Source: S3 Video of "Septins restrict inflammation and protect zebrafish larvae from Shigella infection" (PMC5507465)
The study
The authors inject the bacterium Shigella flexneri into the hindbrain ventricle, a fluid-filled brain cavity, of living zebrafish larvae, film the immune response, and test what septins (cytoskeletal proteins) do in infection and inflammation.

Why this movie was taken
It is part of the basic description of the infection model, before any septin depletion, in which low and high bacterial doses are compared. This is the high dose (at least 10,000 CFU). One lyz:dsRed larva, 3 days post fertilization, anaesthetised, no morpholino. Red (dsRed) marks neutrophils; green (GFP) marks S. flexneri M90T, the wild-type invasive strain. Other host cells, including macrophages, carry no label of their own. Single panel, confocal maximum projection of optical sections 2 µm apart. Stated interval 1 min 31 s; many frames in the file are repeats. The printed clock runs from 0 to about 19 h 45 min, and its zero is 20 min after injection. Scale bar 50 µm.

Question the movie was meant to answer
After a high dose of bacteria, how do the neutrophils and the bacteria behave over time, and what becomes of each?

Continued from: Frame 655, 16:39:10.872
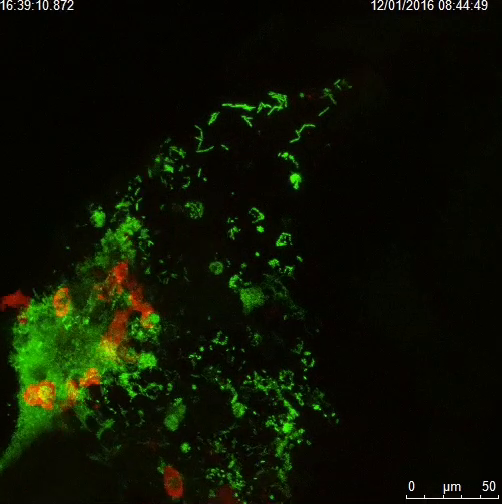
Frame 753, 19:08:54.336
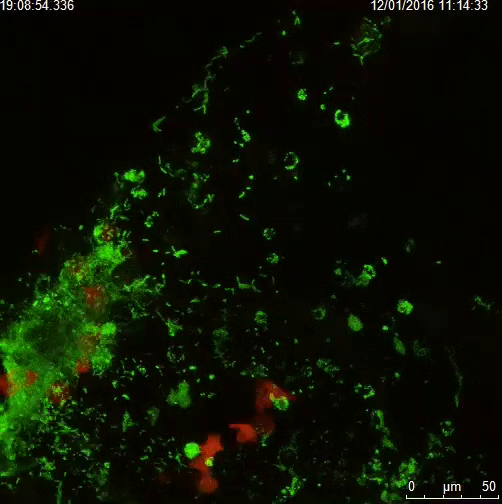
An unlabelled phagocyte, probably a macrophage, is now clearing bacteria that neutrophils left alone. From about 16 h 48 min a rounded, dsRed-negative body with a GFP haze travels along the long strands at the tip and gathers them onto or into itself, leaving one strand-filled, cell-sized body by 17 h 12 min. Such directed movement means a living cell; a neutrophil that had lost dsRed is less likely. Other strands persist nearby.

The infected area is also spreading. Two recognisable GFP bodies stand about 68 µm apart at 16 h 42 min, 82 µm at 17 h 43 min and 100 µm at 18 h 32 min. Sample drift would carry both together, so swelling, loosening or flattening of damaged tissue fits better, possibly in a failing larva. Near the carpet, the bacterial outlines of cell-sized spaces break into scattered rods by about 18 h 44 min, consistent with host-cell collapse.

Neutrophils along the carpet's swarm-facing edge progressively dim, and several become rounded and GFP-speckled, suggesting death after uptake, while the carpet persists. Yet recruitment has not stopped: stretched, strongly dsRed-positive cells appear from about 16 h 54 min, join others on the remote rods, and later form a small chain. One curves around a GFP-positive clump at 19 h 09 min, perhaps attempting uptake.

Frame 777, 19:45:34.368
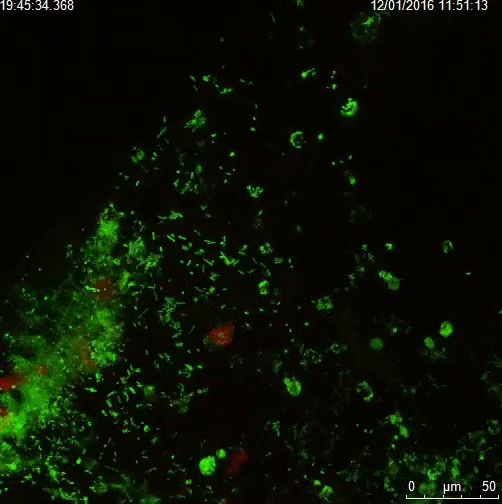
The bacteria have outlasted the neutrophil response by the end of this recording. The chain of stretched neutrophils breaks up by about 19 h 27 min, and the GFP-positive clump one of them curved around survives as the cell leaves, so no uptake followed. One neutrophil then presses against a faint GFP-positive body, bends around it at 19 h 39 min, and ends compact and GFP-speckled as that body shrinks. Partial uptake is plausible, so late arrivals can still act.

A lobed, hazy GFP body nearby holds steady until about 19 h 33 min, then within six minutes gives way to loose rods. Such sudden loss of diffuse GFP suggests rupture of a dying host cell, freeing bacteria. Along the carpet, several neutrophils fade or disappear, consistent with continuing death and dsRed leakage.

Few neutrophils remain in view among widespread rods: the strongly dsRed-positive area is down to a few per cent of its peak near 2 h 30 min. In this larva, then, recruitment and uptake were vigorous, but phagocyte loss outpaced bacterial clearance.

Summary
Bacteria in the hindbrain ventricle draw in neutrophils, which swarm, engulf them and are lost. Twenty minutes after injection (clock 0), abundant *Shigella* faced two neutrophils in view. Neutrophils reached them by about 6 min, carried GFP-positive spots from about 30 min, and packed into a swarm by 1 h 19 min, perhaps through self-amplified signalling. GFP-positive area fell to about half by 2 h 50 min, then recovered to its starting level by about 5 h to 5 h 30 min and later exceeded it. A bacterial carpet beside the swarm was visited singly from about 30 min but gained a second swarm only at 5 h 36 min to 5 h 51 min. Loaded cells stopped moving, and from about 6 h 30 min individual neutrophils abruptly lost dsRed, some leaving GFP-positive remnants. The dsRed-positive area fell by about two thirds between 6 h and 10 h although newcomers kept arriving; the old swarm was almost empty by 14 h. Later, GFP-filled bodies burst into rods and the infected area spread; few neutrophils remained in view at 19 h 45 min.

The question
After a high dose, neutrophils are recruited quickly, take up bacteria and halve the GFP-positive area, but most then disappear while bacteria persist and probably multiply. The movie answers this partly. Recruitment and bacterial persistence are clear: compare 0, 2 h 30 min, 5 h 30 min and 19 h 45 min. Uptake is well supported by GFP cores inside dsRed rims at 6 h 28 min. Neutrophil death is inferred from arrest followed by sudden dsRed loss (7 h 01 min to 7 h 14 min; 11 h 12 min to 11 h 15 min), without a death marker, and some cells may have left. In other work, lethal *Shigella* doses almost eliminated zebrafish neutrophils by 24 h (PMC3764221). GFP area is not a count of live bacteria. In the paper's low-dose S2 Video, GFP-positive area fell below a twentieth within about 4 h and stayed low, but single larvae cannot establish a dose effect.

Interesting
1. Neutrophils can sit round and still for hours, then lose dsRed within about three to six minutes, with or without much visible GFP. Sudden membrane failure is likely; whether *Shigella* causes it is unknown. Test with a membrane-permeability dye, a bacterial viability reporter and a type III secretion mutant.

2. Neutrophils visited the dense carpet for about five hours before swarming there. Stronger signals from the first swarm may have dominated until it declined. The delay is clear; the mechanism is a guess. Test by blocking LTB4 signalling, imaging neutrophil calcium and tracking cells in three dimensions.

3. Bacteria form rings and smooth spheres of cell size with little or no dsRed, several later giving way to loose rods or ghosts within minutes (12 h 46 min to 12 h 50 min; 14 h 49 min to 14 h 55 min; 19 h 33 min to 19 h 39 min). Some could be infected macrophages, others neutrophils that have lost dsRed. At 16 h 48 min to 17 h 12 min one dsRed-negative body moved along bacterial strands and gathered them, as a living macrophage would. Movement and dispersal are clear; host identity is uncertain. Test with a macrophage reporter, a host-membrane marker and single optical sections.

